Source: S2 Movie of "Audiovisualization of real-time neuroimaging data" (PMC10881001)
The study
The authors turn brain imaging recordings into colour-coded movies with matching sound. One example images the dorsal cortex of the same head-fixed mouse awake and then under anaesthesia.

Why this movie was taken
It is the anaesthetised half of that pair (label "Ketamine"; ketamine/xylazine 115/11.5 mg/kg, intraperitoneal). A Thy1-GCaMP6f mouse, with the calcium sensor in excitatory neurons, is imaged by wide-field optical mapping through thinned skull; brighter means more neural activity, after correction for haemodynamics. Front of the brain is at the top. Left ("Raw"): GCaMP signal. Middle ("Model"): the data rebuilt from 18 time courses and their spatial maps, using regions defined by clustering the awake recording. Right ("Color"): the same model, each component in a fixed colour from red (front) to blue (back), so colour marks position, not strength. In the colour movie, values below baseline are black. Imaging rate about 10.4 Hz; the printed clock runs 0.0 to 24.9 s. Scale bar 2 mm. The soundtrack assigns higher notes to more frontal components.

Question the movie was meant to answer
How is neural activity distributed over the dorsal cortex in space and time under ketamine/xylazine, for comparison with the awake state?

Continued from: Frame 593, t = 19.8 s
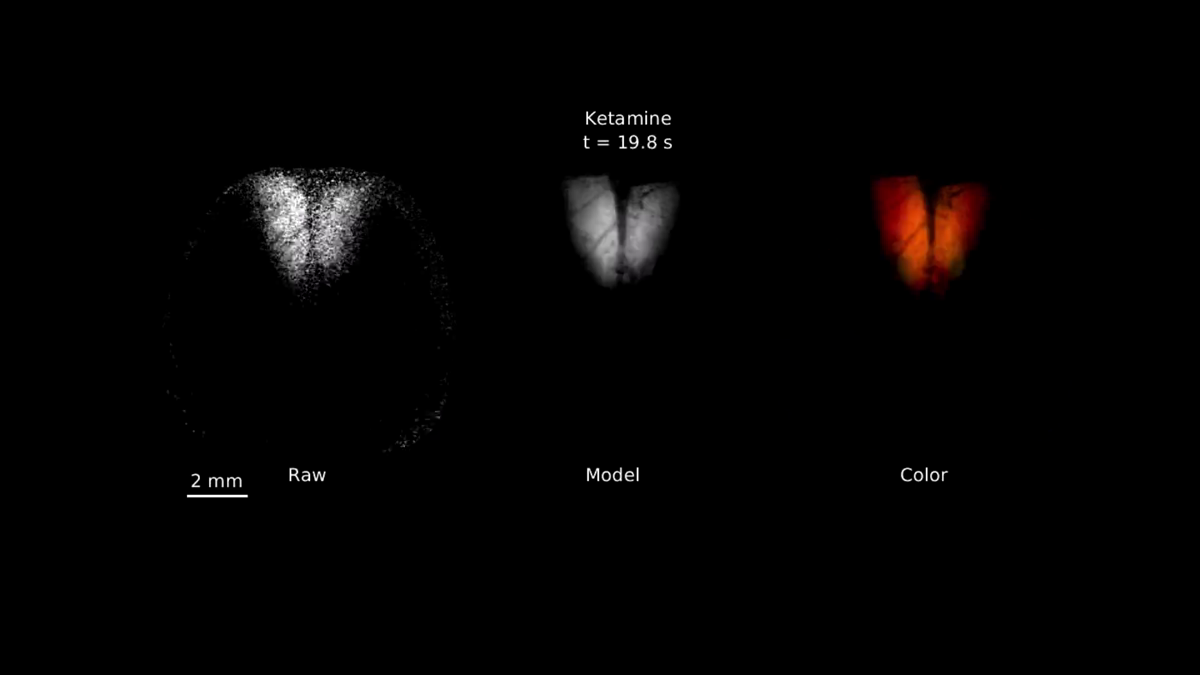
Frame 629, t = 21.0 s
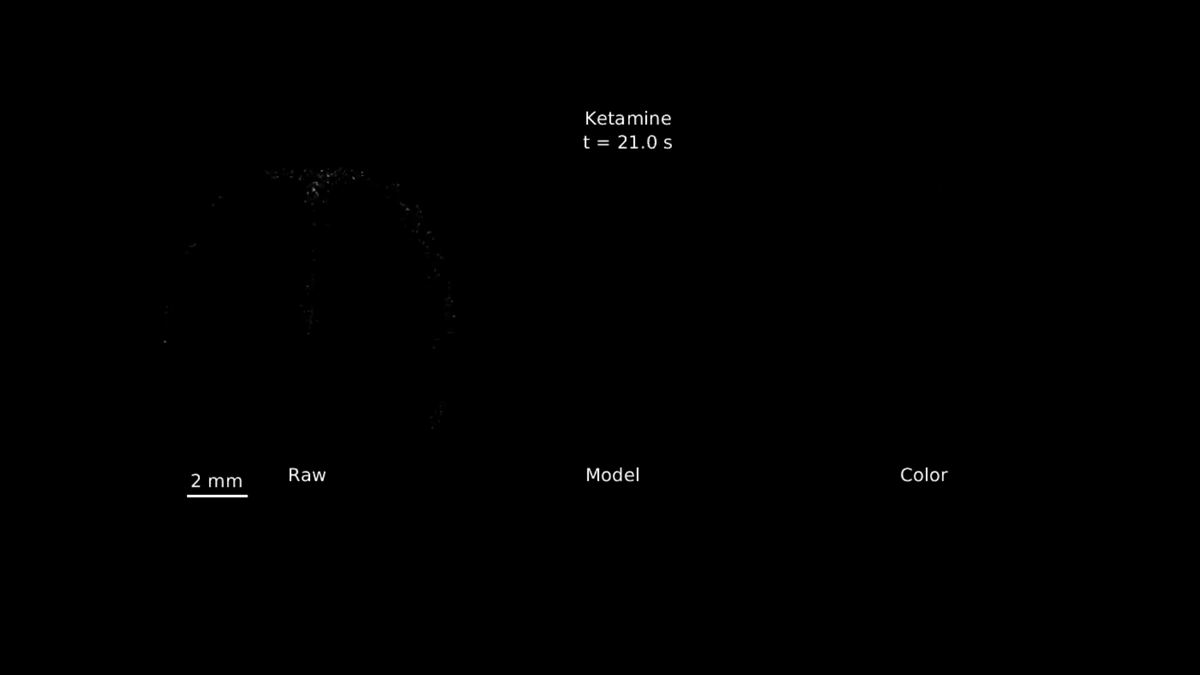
The cortex has run a medial wave, an intense anterolateral one and a weaker, more synchronous one, and is now in a Down state. The frontomedial activity of 19.8 s had passed to an intensely active back by 19.9 s, and at 20.0 s paired somatosensory–parietal patches and weaker anterolateral signal outlasted the midline. At 20.2 s anterolateral sensorimotor cortex fired almost alone on both sides. At 20.3 s frontal and lateral sensorimotor neurons were intensely active, while medial parietal cortex was weaker and visual cortex silent. By 20.5 s visual cortex was strongly active and the front almost silent, so posterior neurons were again recruited late. Anterolateral cortex, weak at 19.4 and 19.9 s, led strongly 0.3 s later, so it either recovers sooner or receives drive that varies between cycles.

After silence at 20.6 s, the faint medial frontal wedge reappeared, again below the model's detection. By 20.9 s activity was nearly global, strongest frontomedially and weakest in posteromedial cortex, then ended within about 0.1 s without a visible posterior phase. Posterior neurons, strongly active 0.4 s earlier, were perhaps still refractory, or the frontal input was weaker; a brief posterior peak between samples is possible.

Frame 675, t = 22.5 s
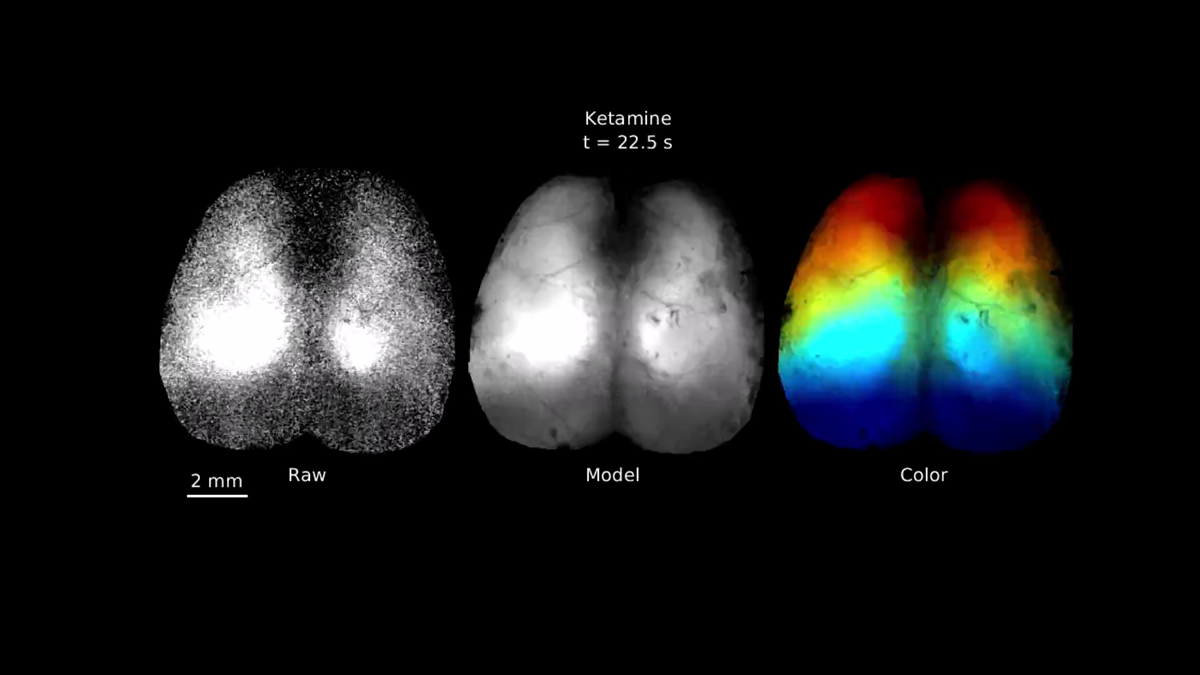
The cortex has run two midline-weighted Up states and a strong anterolateral one, and is now shutting down with parietal neurons active longest. At 21.3 s activity was nearly global, strongest in retrosplenial and visual cortex, and by 21.4 s only the back remained. After silence at 21.5 s, a medial frontal wedge at 21.7 s preceded strong frontal and anterolateral activity at 21.8 s; at 21.9 s paired parietal patches outlasted a silent front. By 22.1 s the back was silent and anterolateral sensorimotor neurons had ignited on both sides. They intensified largely in place until 22.2 s, with the midline still weak; by 22.3 s activity was nearly global, weakest in visual cortex. This suggests local recurrent build-up followed by rapid long-range recruitment, though thalamic drive could produce both phases.

Parietal patches also preceded the lateral frontal starts at 13.2 and 20.2 s. Parietal output may bias lateral networks to restart first, but the frontomedial onset at 15.2 s shows that this is not a rule. Anterolateral cortex had itself been strongly active at 21.8 s, so here its lead cannot be explained by having rested.

Visual cortex is now weakly active, so this wave apparently ends in parietal cortex, unless a visual peak fell between samples. The stronger parietal side has switched since 21.9 s, arguing against a fixed optical asymmetry. Parietal remnants 0.6 s apart again fit 1.7 Hz.

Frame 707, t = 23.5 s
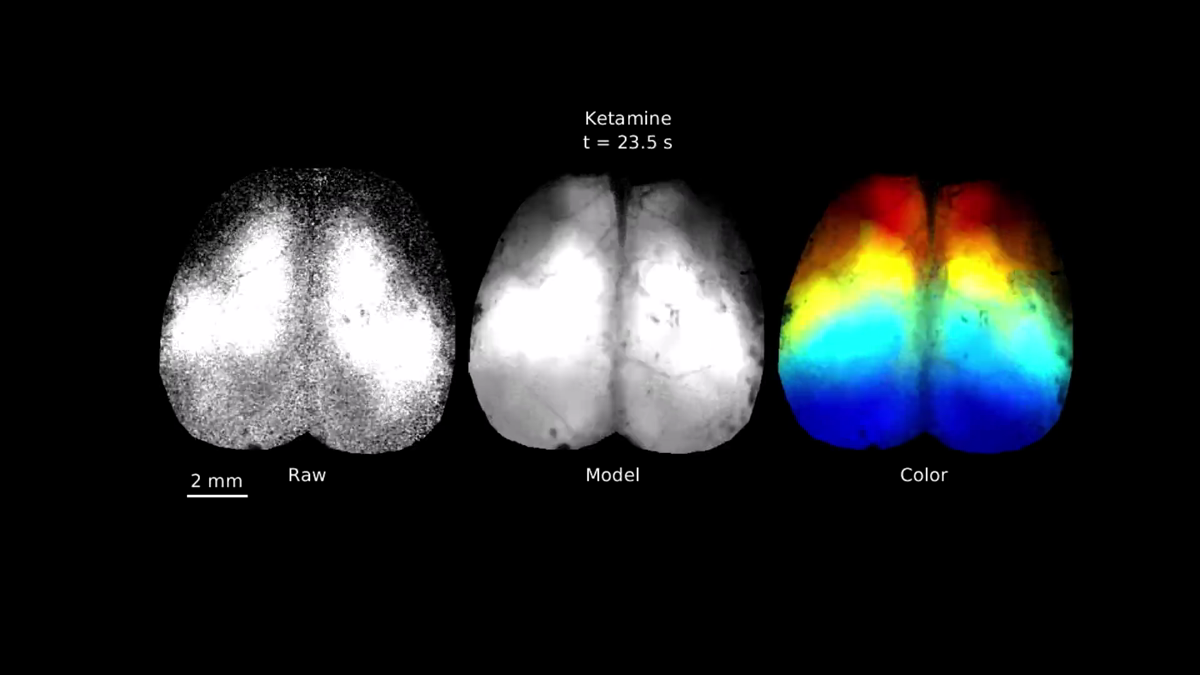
The cortex has run an Up state that began frontally and peaked at the back, then an anterolaterally led one, which is now ending in somatosensory–parietal cortex. After faint parietal remnants at 22.6 s and silence at 22.7 s, frontomedial cortex was intensely active at 22.9 s, with extra lateral activity in one hemisphere. At 23.0 s visual, retrosplenial and parietal neurons of both hemispheres were intensely active while the front was weaker. By 23.1 s this had collapsed, leaving a sensorimotor patch in the same hemisphere and a fainter parietal–lateral patch in the other. At 23.3 s anterolateral frontal cortex fired on both sides, more extensively on the side with the stronger patch, so that patch may have been an early onset rather than a remnant; callosal input or shared thalamic drive could recruit the other side.

By 23.4 s frontal and somatosensory neurons were intensely active but visual and retrosplenial cortex only moderately so, and they remain moderate as the front shuts down. Visual cortex thus went from weak (22.5 s) to intense to moderate, consistent with partial refractoriness after strong firing, though 15.4 s showed this is not a rule. Late phases 0.5 s apart imply roughly 2 Hz here, within the earlier range.

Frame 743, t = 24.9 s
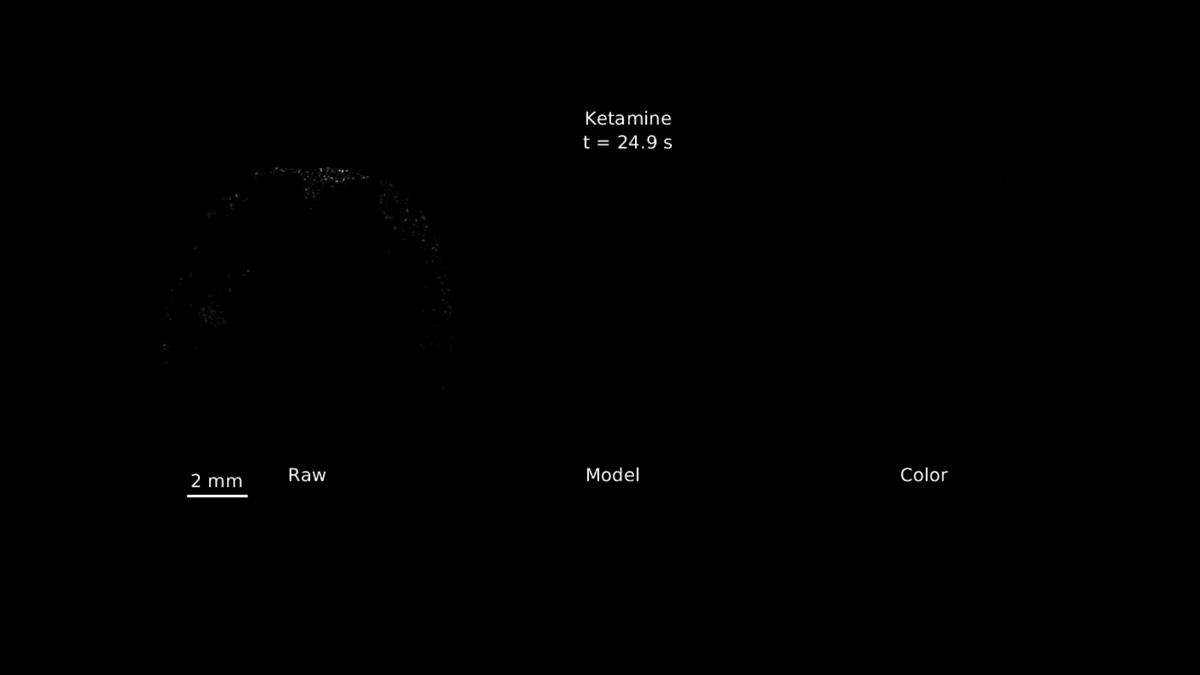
The cortex has run a medial Up state and then a lateral-first, nearly global one, and is again in a Down state. After silence at 23.7–23.9 s, frontomedial cortex of both hemispheres and a visual patch in one hemisphere were active together at 24.1 s, with quiet cortex between them. By 24.2 s frontomedial, retrosplenial and visual neurons were active, with visual cortex still stronger on that side and somatosensory territory weak. After silence at 24.3 s, anterolateral sensorimotor cortex ignited on both sides at 24.5 s while the midline was weaker and the back silent. Everything except visual cortex was intensely active by 24.6 s, and by 24.7 s visual cortex had joined as the front faded, with the posterior midline relatively weak.

The visual patch at 24.1 s cannot have been reached by continuous spread across the cortex; direct long-range projections, thalamic drive or an independent local start are possible. The next wave began largely where the last was weak, consistent with brief regional refractoriness, although visual cortex fired strongly in both. No parietal remnant was visible before this onset, which weakens my 22.5 s suggestion of parietal seeding.

Overall, excitatory neurons under ketamine/xylazine produced brief, mostly bilateral Up states at about 1.8 Hz, usually front to back but with variable starting sites. This variability probably reflects uneven recovery plus changing thalamic or corticocortical drive.

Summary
Excitatory cortical neurons excite one another locally and across areas, so once enough are released from suppression they can ignite together as an Up state. Potassium currents, synaptic depression and inhibition probably then end it. Under ketamine/xylazine the dorsal cortex did this 45 times in the 24.9 s described here, about 1.8 Hz, mostly separated by signal at or below baseline. Two other Thy1-GCaMP6f mice under ketamine/xylazine peaked at 1.7 and 1.9 Hz, with mainly frontal origins (PMC7189682).

Frontomedial cortex of both hemispheres often led (5.2, 5.9, 12.2, 15.8, 19.8 s), and retrosplenial, parietal and visual areas followed within about 0.1–0.2 s (4.8, 6.7, 11.0, 17.0 s). Other waves began anterolaterally (1.7, 2.8, 14.6, 16.2, 20.2, 22.1, 24.5 s), usually soon after a medial wave. One began as a one-sided somatosensory focus (8.4 s). Some waves were partial (9.2, 17.8, 18.8 s) or ended without a visible posterior phase (21.0 s). Long-range cortical connections or shared thalamic drive probably synchronise the areas. There was no lasting change in pattern, and the file continues in the same way to 60 s at about 1.7 Hz overall.

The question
The movie answers the question partly. Within this recording the distribution is clear: brief, mostly bilateral activations alternate with collective low-signal periods (19.0, 24.9 s), usually travelling front to back (4.7–4.8, 7.1–7.4, 12.8–13.0 s) but with variable starting sites (8.4, 14.6, 24.5 s). This movie alone cannot make the comparison. In the companion awake movie of the same mouse, most fluctuation is slower than 0.5 Hz and near-blank moments are rarer (about 8% against 40% of samples), though display scaling may differ. At 10.4 Hz, near-simultaneous recruitment (3.6 s) cannot be ordered and brief peaks may be missed. Black means at or below baseline, not proven silence. The awake-defined model captures the broad waves but misses small foci. One mouse in one recording cannot show how general the pattern is.

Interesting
1. The starting site depends on timing. Eleven anterolateral starts came a median 0.4 s after the previous wave's onset, against about 0.65 s for 30 frontomedial ones, giving short–long pairs (2.5 and 2.8 s; 15.8 and 16.2 s; 19.8 and 20.2 s). Lateral frontal networks may recover sooner, or a medial wave may trigger a lateral return. The difference in timing is clear at this sampling; its cause is unknown. Faster imaging with thalamic recording or silencing could separate these.

2. Areas that were weak in one wave often led or responded best in the next (anterolateral cortex at 2.5 and 2.8 s; the complementary patterns of 24.2 and 24.5 s), and recently active posteromedial cortex was silent at 18.8 s, suggesting regional refractoriness. Confidence is low to moderate, because parietal cortex at 15.4 s, anterolateral cortex at 22.1 s and visual cortex at 24.7 s fired strongly again. Optogenetic pulses at set delays after a local Up state could map recovery.

3. Small or one-sided foci appear away from the main front: the somatosensory focus (8.4 s), a posteromedial patch (12.2 s), a posterolateral patch (18.7 s), and visual patches that fired together with frontal cortex across quiet cortex (17.8, 24.1 s). The model misses the first three. They may be local Up states or direct long-range recruitment. The foci at 8.4 and 24.1 s are convincing; the faint edge patches at 19.0 and 24.9 s could be noise. Electrodes in these sites, and components refitted to the anaesthetised data, would test this.

